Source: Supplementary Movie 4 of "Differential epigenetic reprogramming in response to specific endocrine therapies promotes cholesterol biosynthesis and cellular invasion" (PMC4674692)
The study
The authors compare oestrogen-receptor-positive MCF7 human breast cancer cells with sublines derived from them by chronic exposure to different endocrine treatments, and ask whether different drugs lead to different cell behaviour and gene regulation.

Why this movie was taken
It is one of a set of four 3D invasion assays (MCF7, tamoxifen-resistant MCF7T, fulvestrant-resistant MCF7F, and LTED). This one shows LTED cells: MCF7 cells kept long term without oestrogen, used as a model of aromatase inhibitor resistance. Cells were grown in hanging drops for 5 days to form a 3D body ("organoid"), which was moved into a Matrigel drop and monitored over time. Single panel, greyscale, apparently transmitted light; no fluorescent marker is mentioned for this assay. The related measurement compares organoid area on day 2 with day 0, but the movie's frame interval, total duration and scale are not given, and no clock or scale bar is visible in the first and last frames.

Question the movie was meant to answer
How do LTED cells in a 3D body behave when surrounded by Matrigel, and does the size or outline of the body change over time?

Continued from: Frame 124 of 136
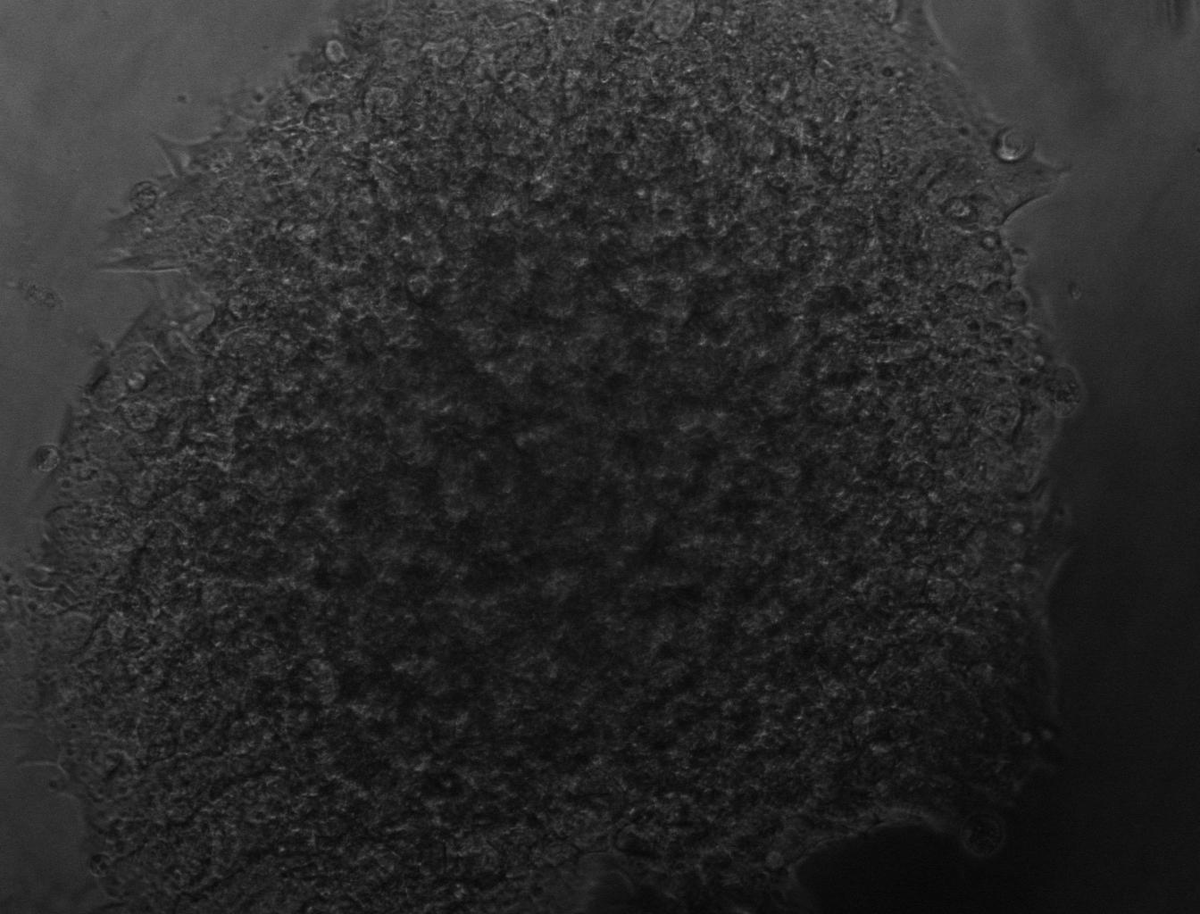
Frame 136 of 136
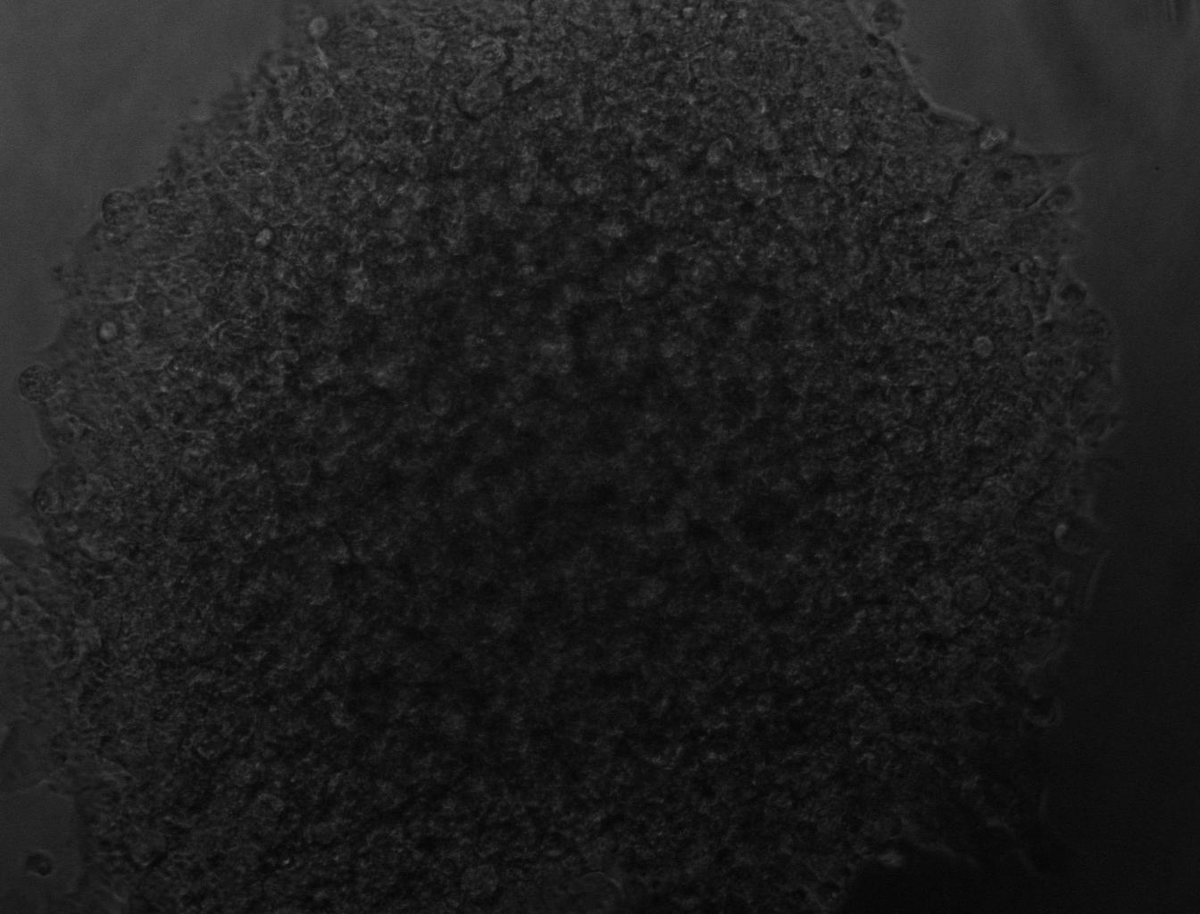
The LTED cells end the movie as one broad collective front, replacing spiky outgrowths with occupied tissue. On the flank facing the outlying cluster, the outgrowth's long spikes shorten and disappear as tissue fills the notch below and the whole margin moves outward into a rounder, scalloped edge. Leaders' grip has probably given way to followers advancing alongside them, although dimming could hide the finest projections.

The outlying cluster now moves inward about four times faster than over the previous interval, until the margin meets it about midway; it lingers briefly as a granular patch at the edge and is then no longer distinct. Its speeding up as it nears the spikes suggests that nearby cells are tugging on it or on the gel around it, although it could be crawling, and incorporation cannot be told from simple overrunning. The opposite flank likewise advances past a loose cell's former position, and concave gaps near the lower end partly fill.

Rounded cells remain attached as the front moves, while a newly visible isolated one could have detached or come into focus. Overall, the body enlarges mainly by cohesive invasion after brief compaction; proliferation probably contributes but remains unmeasured, and much of the margin now lies outside the field.

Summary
LTED cells begin as a cohesive ovoid, probably held by E-cadherin junctions and cortical actomyosin. The body tightens briefly, losing about 8% of its area by frames 5–8, then regains its starting area by about frame 14 as a smooth lobe bulges from one end of its long axis. A ragged fringe appears near the other end by frame 28 and a third site by frame 42. Cells advance as thin, spiky, translucent sheets, and dense granular tissue then fills in behind them. Leaders probably grip or degrade Matrigel while followers stay joined. Smooth, taut rims persist between sites, making the body angular by frames 61–67. Outgrowths merge and overrun these rims, leaving an almost continuous front by frame 107. Loose cells near one outgrowth shift inward from about frame 107, suggesting local gel traction, and the margin meets one cluster before frame 136. Proliferation, core flow and flattening may all add area. Times are frame numbers only, because the interval is unknown.

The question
The movie answers this clearly for outline and direction of size change, but only partly for mechanism. LTED cells do not stay as a compact ovoid: after slight shrinkage (frames 1–8) they spread into Matrigel, from local sites (17–46), then broad fronts (61–89), then an almost continuous margin (107–136). Projected area has roughly doubled by frame 67 and trebled by frame 89, and the part still in view exceeds four times the starting area at the end, an underestimate because the body leaves the field. Invasion looks collective; no lasting single-cell escape is proven. One plane cannot separate invasion from proliferation, flattening or spreading on a nearby surface, and day 2 cannot be identified. In the companion movies, separate parental MCF7 pieces fuse into one smooth body with no such outgrowths over a similar number of frames, while mock-treated LTED cells repeat this pattern of local sites joining around taut rims. Each is a single example, so they support a difference between lines but do not measure it.

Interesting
First, outgrowth starts at a few sites, the earliest near the ends of the long axis, while smooth rims persist between them. Leader cells may arise where curvature, junctions or gel differ, with actomyosin cables restraining the rest. The pattern is clear and recurs in mock-treated LTED cells; the cause is a guess. Image F-actin, phospho-myosin and E-cadherin, cut rims with a laser, and vary starting shape.

Second, the gel near the body seems to be pushed before it is pulled. Outlying bodies on the older-lobe side are displaced outward from about frame 46, whereas a cluster and a neighbouring small cell move inward together after frame 107. On the opposite flank a newcomer travels much further than a nearer pair, which stays still, so that cell is probably migrating. I am confident in the movements, less so in traction. Embed beads, map displacement in 3D and inhibit myosin II.

Third, rounded cells accumulate at the margin, and one persists from a stalk to nearly flush with the sheet. They may be dividing, dying or weakly attached; long persistence makes ordinary mitosis less likely for that one. Confidence in identity is low. Track labelled nuclei with a caspase reporter and a membrane marker.

